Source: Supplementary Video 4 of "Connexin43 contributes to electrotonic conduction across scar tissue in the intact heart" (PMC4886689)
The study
The authors make transmural scars in the ventricles of living mice, let them recover for 30 days, and test whether non-myocyte cells in the scar are electrically connected to the surrounding heart muscle.

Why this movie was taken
It is part of an S1–S2 pacing test in a heart with a left ventricular cryoinjury scar. The excised, perfused heart was given transmural incisions to alter the route through muscle, then paced with ten regular S1 beats (100 ms cycle) followed by one early S2 beat. This movie shows the S2 beat, delivered 70 ms after S1. Optical mapping of the voltage-sensitive dye di-4-ANEPPS, with contraction blocked by blebbistatin; the signal reports membrane voltage. Recording was at 1000 frames per second; the movie's own frame interval and scale are not stated. No colour key is given for this movie. The black central oval and black lines at the right are unlabelled. The genotype is not stated for this heart, but is probably wild-type C57BL6.

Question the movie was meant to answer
Where and when does electrical activation appear after an early paced beat, and what path does it take relative to the scar?

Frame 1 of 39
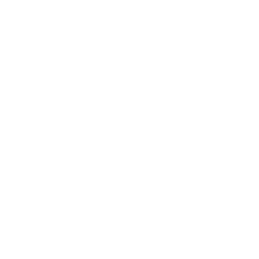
The ventricle is mostly between action potentials, with no clear S2 wavefront yet. In this excised, perfused mouse heart, cardiomyocytes normally relay excitation through gap junctions: sodium current depolarises each cell, current flows into its neighbours, and repolarisation then restores excitability. Thirty days after cryoinjury, a scar should consist largely of fibroblasts and collagen, which cannot fire action potentials by themselves but may carry current passively if coupled to myocytes. The dark oval is unlabelled but is probably the masked scar, since the movie's legend describes activation at the scar's far border. The dark lines beside it are probably the transmural incisions, which alter the route through muscle.

The S2 beat arrives 70 ms after S1, when sodium channels may not have fully recovered, so conduction could slow or fail where coupling is weak or the current load is high.

If brighter means more depolarised, the di-4-ANEPPS signal is low over most of the myocardium and lowest in the muscle below the incisions. It is strongest around the inner end of the upper incision, on both sides of its tip, where the companion recording of a regular S1 beat in what appears to be the same heart begins. Cells there may already be responding to the S2 stimulus, although one frame cannot exclude residual S1 depolarisation. The more diffuse raised signal elsewhere in the upper muscle and across the oval is more likely S1 recovery or noise.

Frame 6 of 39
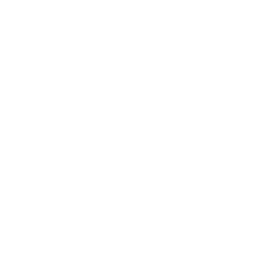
Cells around the inner end of the upper incision give a brief local response while the rest of the ventricle keeps recovering from S1. If brighter means more depolarised, their signal rises slightly until frame 3, then collapses to near the level of its surroundings by frame 6. A rise is not expected from repolarisation, and this is where the regular S1 beat starts. The patch is therefore probably the S2 stimulus depolarising muscle beside the electrode. No front leaves it toward the upper muscle, although the S1 beat spreads that way at once. Conduction block by sodium channels that have not recovered would explain this; purely passive current from the stimulus is also possible.

Muscle further above the cut and below the lower incision darkens slowly, consistent with potassium currents completing S1 repolarisation. The upper oval margin and the muscle across the oval stay relatively bright, so recovery may be uneven, although dye loading or signal scaling could add to the difference.

A small patch of raised signal appears only at the end, at the inner end of the lower incision, against the oval. It could be S2 excitation emerging on the other side of the electrode, passive current or noise; activation should spread from it if it is real.

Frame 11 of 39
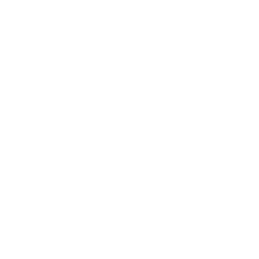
The S2 beat is now exciting the ventricle. From the inner end of the lower incision, beside the oval, depolarisation enlarges frame by frame into a rounded region, spreading along the oval's edge and outward into resting muscle. This growth rules out noise and favours a propagating action potential: each cardiomyocyte's sodium current charges its neighbours through gap junctions. Cells already excited stay bright, as expected if they have not yet repolarised, so brighter does appear to mean depolarised.

The inner part of the strip between the incisions brightens later and more weakly, perhaps through a remaining muscle connection, passive current or scattered light. Muscle beyond the upper incision shows no new wavefront, while muscle across the oval slowly darkens, consistent with continuing S1 recovery.

The small early spread may reflect partly recovered sodium channels and a small source driving much resting tissue; the first cells pause at about half their later brightness. This site is probably not the electrode, because the S1 beat starts at the upper incision and reaches here a few frames later. Excitation has probably passed from the upper cut to the muscle below the lower one without visibly firing the strip between them. It could have gone through deeper muscle or the oval's margin; the frames do not show which.

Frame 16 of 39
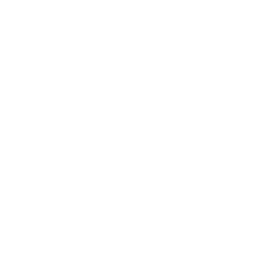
The S2 action potential is now propagating away from the incisions, mainly along the oval's border. Its front advances about three times as far along that border as outward, and most of the muscle toward the outer rim is still unexcited. Known anisotropy could explain this, since current passes more easily along myocyte fibres than across them; uneven recovery from S1 or damaged muscle is also possible, and fibre direction is not visible here.

The muscle excited first also keeps depolarising: its signal was weak, then rose after stronger signal appeared nearer the front. Probably partly recovered sodium channels and the load of resting neighbours blunted the early upstroke, though excitation spreading through deeper layers would also raise the optical signal.

The strip between the cuts brightens only modestly, so passive current or scattered light remains as likely as active conduction. Muscle beyond the upper cut shows no wavefront, and muscle across the oval keeps darkening as S1 recovery continues. So far, nothing shows activation crossing the oval.

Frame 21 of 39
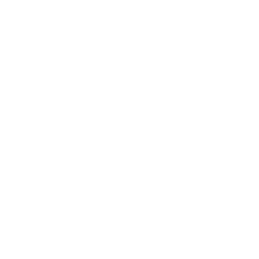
The S2 action potential now sweeps through the full width of the muscle below the incisions, reaching the outer rim while its other edge rounds the lower end of the oval. Outward advance has caught up with border-hugging advance, which weakens the case for fibre anisotropy. In the regular S1 beat the same muscle was crossed outward in roughly a quarter as many frames, so incomplete recovery of sodium channels is a likelier reason for the slow start. The muscle excited first dims slightly at the end, perhaps as potassium currents begin early repolarisation, which is rapid in mouse ventricle.

The strip between the cuts brightens strongly, first along its margin facing the lower cut, then across its width, and last at its outer tip. It nearly matches the excited muscle but follows the muscle across the cut by several frames. That favours active conduction passing back into the strip from below, opposite to the S1 direction, although scattered light would also favour that margin.

Muscle just beyond the upper cut also begins a graded rise, strongest beside the outer half of the cut and weaker along the oval edge, a few frames behind the strip. This could be excitation passing the cut through surviving muscle or coupled scar tissue, or light scatter; a self-sustaining front there would decide. Muscle across the oval remains unexcited.

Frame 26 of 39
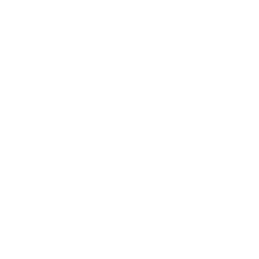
The S2 action potential has now turned under the oval and is climbing its far side, while the main front crosses the muscle below steadily and spans most of the wall. Along the lower far edge of the oval, depolarisation runs ahead of that front: a faint rise appears almost together along a stretch of border, then strengthens and broadens outward. This stretch is covered about three times faster than the border on either side, and the regular S1 beat shows the same near-simultaneous rise. Current leaving the oval could be feeding it, although the climbing front is close enough to contribute. By the end, a second faint rim lights the upper far edge, with unexcited muscle between it and the climbing front.

This separate rim is the clearer sign that activation could be emerging from the oval. If the oval is masked scar, coupled non-myocytes or surviving myocytes inside it could carry current across; deeper muscle or scattered light could also explain it, and the path is hidden.

Muscle against the upper cut becomes about as bright as the strip, most strongly beside the cut's outer half, but the signal fades with distance and no front escapes upward. That fits a local response followed by conduction block, with scatter or passive current as alternatives. Muscle excited first keeps dimming, consistent with repolarisation by potassium currents.

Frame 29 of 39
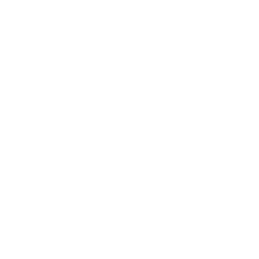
The S2 beat now has a second source on the far side of the oval. The faint rim noted earlier becomes a full action potential: muscle at the upper far edge depolarises first at the border, then outward as a rounded front. It grows as bright as the muscle below, while resting muscle still separates it from the climbing front. That makes scattered light or passive current an unlikely sole cause and favours breakthrough excitation from within or beneath the oval.

The two fronts then close on the gap and merge, so the last muscle between them is excited from both sides. Refractory cells behind each front should prevent either from passing through the other.

No front reaches this site over the top, where muscle stays mostly at rest. If the oval is scar, coupled non-myocytes or surviving myocytes probably carried current through it, but deeper muscle or Purkinje fibres could do the same. The outer far wall remains largely unexcited.

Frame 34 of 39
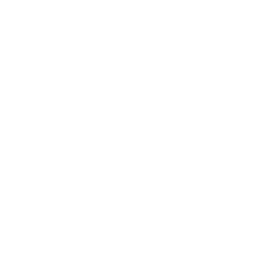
The S2 action potential now sweeps over the far wall and around the top of the oval. The merged fronts excite the remaining outer far wall, then the wave moves through the upper muscle toward the incisions, leading along the oval border and outer rim. By the end, only a pocket of muscle beyond the upper cut remains near rest, with depolarisation closing in on it.

This upper muscle is therefore activated late, by the long way around. The cells right against the upper cut stay fairly bright but have launched no front into the pocket, favouring block between the two. The incisions alone do not explain that block: in the regular S1 beat, with the same cuts, excitation left the upper cut straight into this muscle, making it among the first to fire. Incomplete recovery after the early S2 stimulus, perhaps with a small source facing a large load, is the likelier cause.

Spread is faster than the slow start, probably because a broad front supplies more current and sodium channels have had longer to recover; in a model of infarcted muscle, premature beats also speed up as they travel (PMC4267181). Behind the front, the far wall dims slightly while staying well above rest, consistent with rapid early repolarisation by potassium currents. Breakthrough at the far oval edge gave this wave a head start, but its hidden path remains unresolved.

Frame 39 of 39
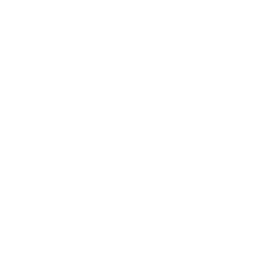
The S2 action potential completes its long route by exciting the last resting muscle, beyond the upper incision. The pocket shrinks steadily toward the cut as the front advances, and its muscle depolarises sharply in the last frames. The narrow band right against the cut behaves differently: beside the cut's outer half it shows no second upstroke, and beside the inner half any late rise only regains its earlier level. Its cells may have fired earlier and still be refractory, leaving the late wave to end against them; earlier scattered or passive signal cannot be excluded. Either way, the direct route from the electrode into this muscle was blocked on this beat.

Behind the front, the upper muscle falls from a bright peak to an intermediate level within a few frames, consistent with mouse myocytes' fast transient outward potassium current, followed by slower recovery.

The strip between the cuts does not brighten again, so no re-entry is visible: still-depolarised, refractory muscle and the incision probably stop the wave. Overall, the far oval edge fired well before the upper muscle near the cuts, the reverse of the regular S1 beat. That fits transmission through coupled scar, but deeper surviving myocytes remain possible because the oval's interior is hidden.

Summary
Ventricular cardiomyocytes relay an action potential by passing current through gap junctions; refractory cells behind the front keep it moving forward. Times are frame numbers. If each is one 1000-per-second recording, the movie spans about 39 ms, but this is not stated.

In frames 1–6 most muscle is recovering from S1, while a patch at the inner end of the upper incision brightens briefly and fades. It is probably a local response to the S2 stimulus, because the regular S1 beat starts there. From frame 6, and clearly by frame 11, S2 depolarisation grows beside the lower incision. It spreads slowly at first, then fills the muscle below the cuts and reaches the oval's lower end by frame 21. The strip between the cuts brightens, then a narrow band of muscle beyond the upper cut.

Near frame 26 a separate signal appears at the oval's upper far edge. By frame 29 it is a strong second front, merging with the one climbing from below. The combined wave crosses the far wall and upper muscle by frame 34, and reaches the muscle near the upper cut by frame 39. Earlier-excited tissue has dimmed but remains above rest, and no re-entry is visible.

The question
The movie answers this partly. The surface sequence is clear: after the brief response at the upper cut (frames 1–4), propagation starts beside the lower incision (frames 6–11) and travels under the oval (frame 21). It breaks out at the upper far edge ahead of the climbing front (frames 26–29), then passes over the top to the muscle near the upper cut (frames 34–39). The short route into the upper muscle is blocked on this beat. The incisions alone do not explain this, because in the S1 beat excitation left the upper cut in both directions; incomplete recovery is the likelier cause.

The separate breakthrough suggests that current crossed the oval, which is probably the scar. With the upper route blocked, no wave over the top can explain it, whereas in S1 that wave reaches the far edge at about the same time as the local activation. The oval's interior is still never seen. Coupled non-myocytes, surviving myocytes, deeper muscle or Purkinje fibres could each have carried the current. In other mouse cryolesions, histology found no surviving myocytes and slow electrotonic conduction entered the scar (PMC5940892), which favours non-myocytes, but this movie alone cannot choose.

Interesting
1. The upper far-edge breakthrough (frames 26–29) is confined to one stretch of border, and a stretch of the lower far edge also lights almost at once (frame 24). Both sites appear in the S1 beat too. Preferred paths, or a favourable balance between current source and resting muscle, could explain this. I am fairly sure of the sites and unsure of the cause. Pacing from several sites, followed by serial histology for myocytes, fibroblasts and connexin 43, would test it.

2. A narrow band against the upper cut brightens over frames 19–29 and launches no front. When the late wave arrives, its outer part shows no second upstroke. Cells there may have fired and then met block, or the signal may be scatter or passive current. My confidence is moderate to low. Microelectrode recordings on both sides of the cut would distinguish these.

3. S2 grows slowly near its origin, then speeds up. Below the cuts, its outward spread is slowed much more than its spread along the oval, compared with S1. Incomplete sodium-channel recovery or a small source driving a large load could explain this; confidence is moderate. Comparing S2 at several intervals from the same site would separate them: delay from recovery should shrink at longer intervals, whereas delay from load should persist.

